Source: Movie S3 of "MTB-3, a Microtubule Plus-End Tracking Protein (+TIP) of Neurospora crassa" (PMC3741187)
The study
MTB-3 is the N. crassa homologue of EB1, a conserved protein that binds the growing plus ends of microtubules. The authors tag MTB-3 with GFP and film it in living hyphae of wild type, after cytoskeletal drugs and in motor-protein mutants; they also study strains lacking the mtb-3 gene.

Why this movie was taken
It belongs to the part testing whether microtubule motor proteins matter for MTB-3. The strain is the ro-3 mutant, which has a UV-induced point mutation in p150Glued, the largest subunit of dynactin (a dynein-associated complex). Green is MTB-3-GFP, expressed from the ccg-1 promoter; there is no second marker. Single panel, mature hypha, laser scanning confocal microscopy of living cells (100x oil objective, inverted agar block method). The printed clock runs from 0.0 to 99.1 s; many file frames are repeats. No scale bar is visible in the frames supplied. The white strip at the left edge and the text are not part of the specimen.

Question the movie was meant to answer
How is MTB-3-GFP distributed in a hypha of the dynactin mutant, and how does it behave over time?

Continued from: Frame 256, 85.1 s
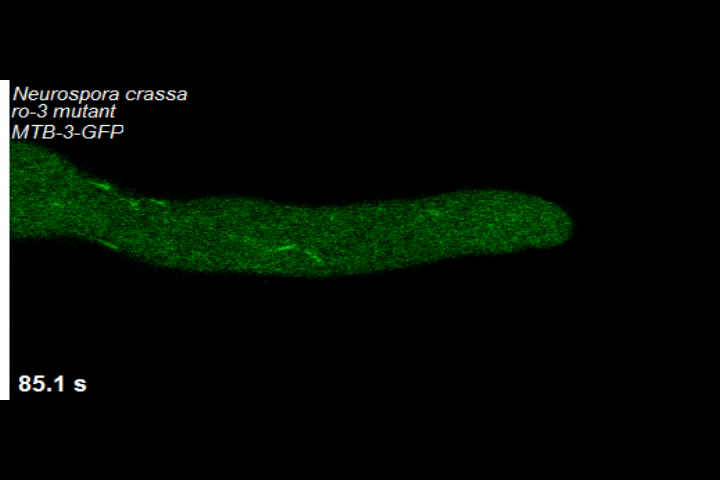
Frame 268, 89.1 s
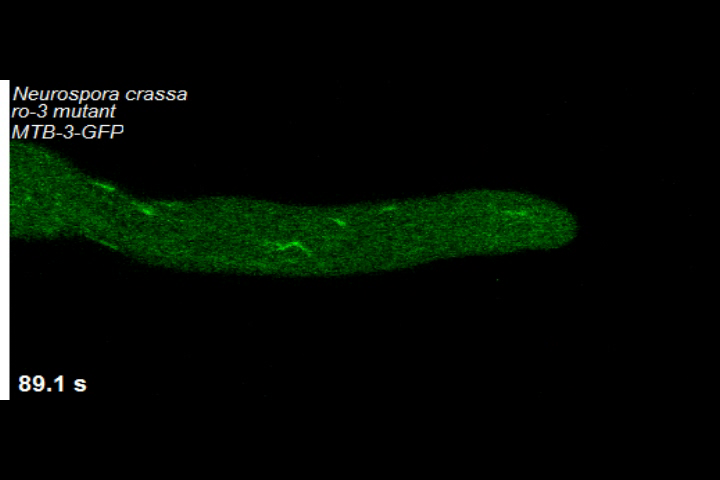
MTB-3 on the rearward-moving segment mid-hypha stops progressing once it reaches the streak behind it. They join into a peaked line by 87 s, whose vertex stays in place to 89 s, and the rear limb becomes kinked. Since the two approached separately, they are probably two microtubules meeting or crossing, with growth stalled or one bending on contact; a simple overlap in the section would look similar. This rearward run therefore lasts only a few seconds.

Closer to the apex, MTB-3 newly labels a spot at 86 s that becomes a short oblique streak and moves two to three times as far as the tip, perhaps a growing end. An edge streak from 88 s brightens in place. Another appears just behind the dome at 88–89 s, so labelled structures again reach this region, although the extreme tip stays diffuse.

In the neck, the foremost streak slows to about three to four times apex speed and fades. The one behind turns inward and brightens, while the rearmost only matches the apex and the opposite streak stalls: these ends still behave independently.

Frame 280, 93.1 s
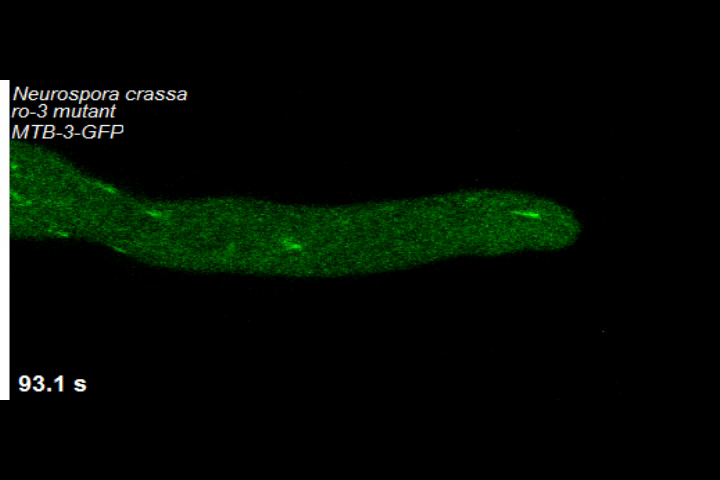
MTB-3 now marks a fast run just behind the dome. The streak that appeared there fades at 90–91 s, then sharpens by 92 s farther forward. By 93 s its front has gone about four times as far as the apex, and its rear has followed. A growing plus end approaching the tip fits well, but the dimming means this could be a different microtubule or one sliding back into focus. The extreme tip stays diffuse.

Mid-hypha, the peaked line loses both limbs by 92 s while its vertex stays put, leaving a compact spot and then a short streak. MTB-3 probably leaves two stalled microtubules, or they tilt out of the section. The rearward run does not resume.

In the neck, the inward-turning streak runs on until 92 s, about six times as far as the apex, then its front falls back by 93 s as if growth had stopped. On the opposite edge, a streak resumes at two to three times apex speed, so its stall was temporary, and another appears behind it from 91 s and moves tipward too. The rearmost streak only matches the apex, and a spot behind the neck barely moves.

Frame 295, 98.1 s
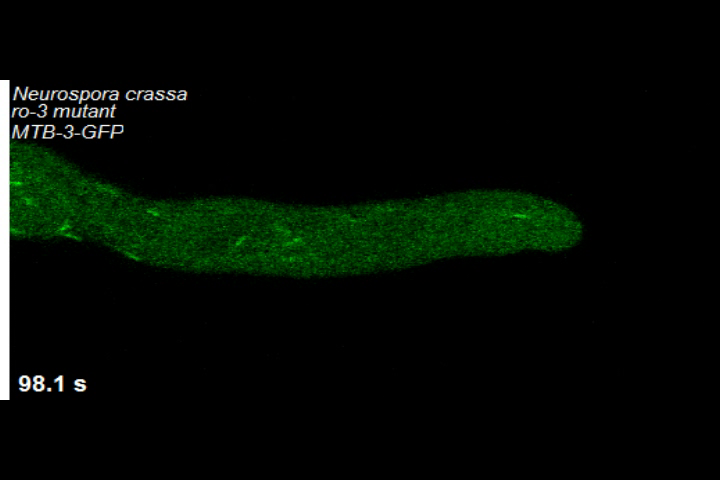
MTB-3's fast run near the tip ends without reaching the extreme apex. The streak's front goes only about twice as far as the apex until 96 s; then signal is lost from the front and by 98 s only a short, dim rear portion remains. A plus end that paused and lost MTB-3 would look like this, as would a microtubule tilting out of the section.

Mid-hypha, a forked figure returns by 95 s where two limbs had vanished, so I was too quick to favour MTB-3 leaving stalled microtubules; tilting or rebinding is likelier. It dims again by 98 s. Behind it, an oblique segment sharpens at 95 s and barely advances.

At the neck, two streaks on one edge advance steadily, three to four times as far as the apex. On the opposite edge, the leading streak slips rearward until about 96 s, as its front loses MTB-3 or shifts back, and the one behind stalls and fades, again arguing against shared flow alone. An oblique segment appears at 94 s beside the rear moving streak and travels with it, possibly a crossing or linked microtubule. MTB-3 labelling therefore persists in this dynactin mutant.

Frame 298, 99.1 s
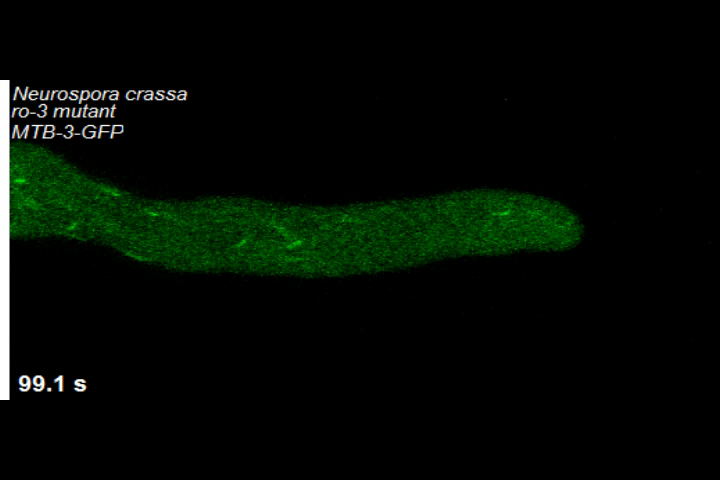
MTB-3 near the tip now lights up farther back as signal is lost from the front. The streak's centre shifts rearward by about its own length in one second, much farther than the apex advances and against the growth direction. That is too abrupt for the runs followed earlier, so the microtubule is probably tilting through the section or a neighbouring one is entering focus; this weakens my reading of a paused plus end losing MTB-3.

Mid-hypha, both limbs of the forked figure brighten again in place, again fitting refocusing or rebinding. At the neck, the oblique segment keeps moving tipward while the edge streak beside it dims, so their shared travel need not mean a link. On the opposite edge, the faded streak returns and the one ahead barely moves.

Overall, MTB-3 still labels moving, microtubule-like structures in this dynactin mutant. Most streaks lie within about 30° of the hyphal axis, a minority oblique or transverse, and few come near the apex. In the paper's wild-type movie, by contrast, comets fill the apical region and reach the dome; one hypha of each cannot show that the mutation is the cause.

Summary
The hypha extends at its apex while MTB-3, an EB1 protein, cycles between a soluble pool and microtubule-like structures. From 0 to 99.1 s the apex advances steadily, by about 1.3 hyphal widths, while the neck contour stays put, so this is growth rather than drift. Most MTB-3-GFP remains diffuse.

Against this pool, streaks and spots appear, move and vanish, partly because microtubules cross the thin section. Some only keep pace with the cytoplasm. Others run tipward about three to seven times faster than the apex: near the dome (31–36 s), mid-hypha (31–42 s), along the neck edge (one streak followed from about 30 s to past 60 s), on an oblique path (54–81 s) and just behind the dome (89–93 s). The neck is only slightly narrower than the hypha ahead, so flow alone cannot account for these speeds, or for neighbours moving unequally. Growing plus ends fit best; sliding is not excluded.

Movement away from the tip is less common but clear. A mid-hypha streak retreats for about 20 s (45–65 s), roughly three times as fast as the apex advances, and another does so briefly (81–85 s). Labelled structures approach the dome several times, yet its extreme tip stays diffuse.

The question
The movie answers this for one hypha. In this ro-3 cell, MTB-3-GFP is mostly cytoplasmic, with scattered short streaks and spots concentrated in the neck and mid-hypha, mostly near the hyphal axis with an oblique or transverse minority. The 31.0, 61.0 and 81.0 s frames show this best. Few structures lie near the apex: in this section, none is centred within about two-thirds of a hyphal width of the tip. Over time they run tipward, retreat, stall, flicker or drift. MTB-3 can therefore still label moving, microtubule-like structures despite the p150Glued mutation. The paper's wild-type movie looks different: about ten times as many labelled structures lie in the last three to four hyphal widths, and some reach the dome. That suggests fewer labelled ends near the apex in ro-3. It cannot separate fewer microtubules there from weaker MTB-3 loading, because there is no microtubule marker, only one hypha and focal plane per strain, and the soluble pool may mask faint comets.

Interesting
1. *Apex turning.* The apex veers gradually toward one side from about 20 s, most clearly after 80 s, shifting by about a fifth of a hyphal width. Uneven vesicle delivery by a disordered microtubule array could do this; in N. crassa, microtubule disorganization makes the Spitzenkörper wander (PMC5133687). I am sure of the turn, unsure of the cause. Test: film the Spitzenkörper and microtubules together in ro-3 and wild type.

2. *Rearward movement.* The 45–65 s streak travels along its own length, against growth, and shorter retreats occur at 26–30, 45–49 and 81–85 s. Some plus ends probably point rearward, or microtubules slide. This need not reflect the mutation: the paper describes wild-type comets moving both ways, and mixed polarity is reported at N. crassa tips (PMC5133687). I am confident of the retreat, moderately of rearward growth. Test: photobleach marks on tubulin while tracking MTB-3; marks stay still during growth but move during sliding.

3. *Growth without apical comets.* The apex advances while its extreme tip lacks clear comets, whereas wild-type comets reach the dome. Continuous microtubule contact may not be needed over this period. I am sure of the pattern in this section, but comets could lie outside it. Test: fast three-dimensional imaging with native-level MTB-3, comparing comet arrivals with growth rate.

4. *No nuclear gaps.* The soluble pool lacks the dark round gaps, probably nuclei, that wild type shows just behind the apex. Dynein and dynactin distribute nuclei in Aspergillus (PMC6065395), so nuclei may be held back here. My confidence is moderate, from one hypha. Test: add a nuclear marker to ro-3.

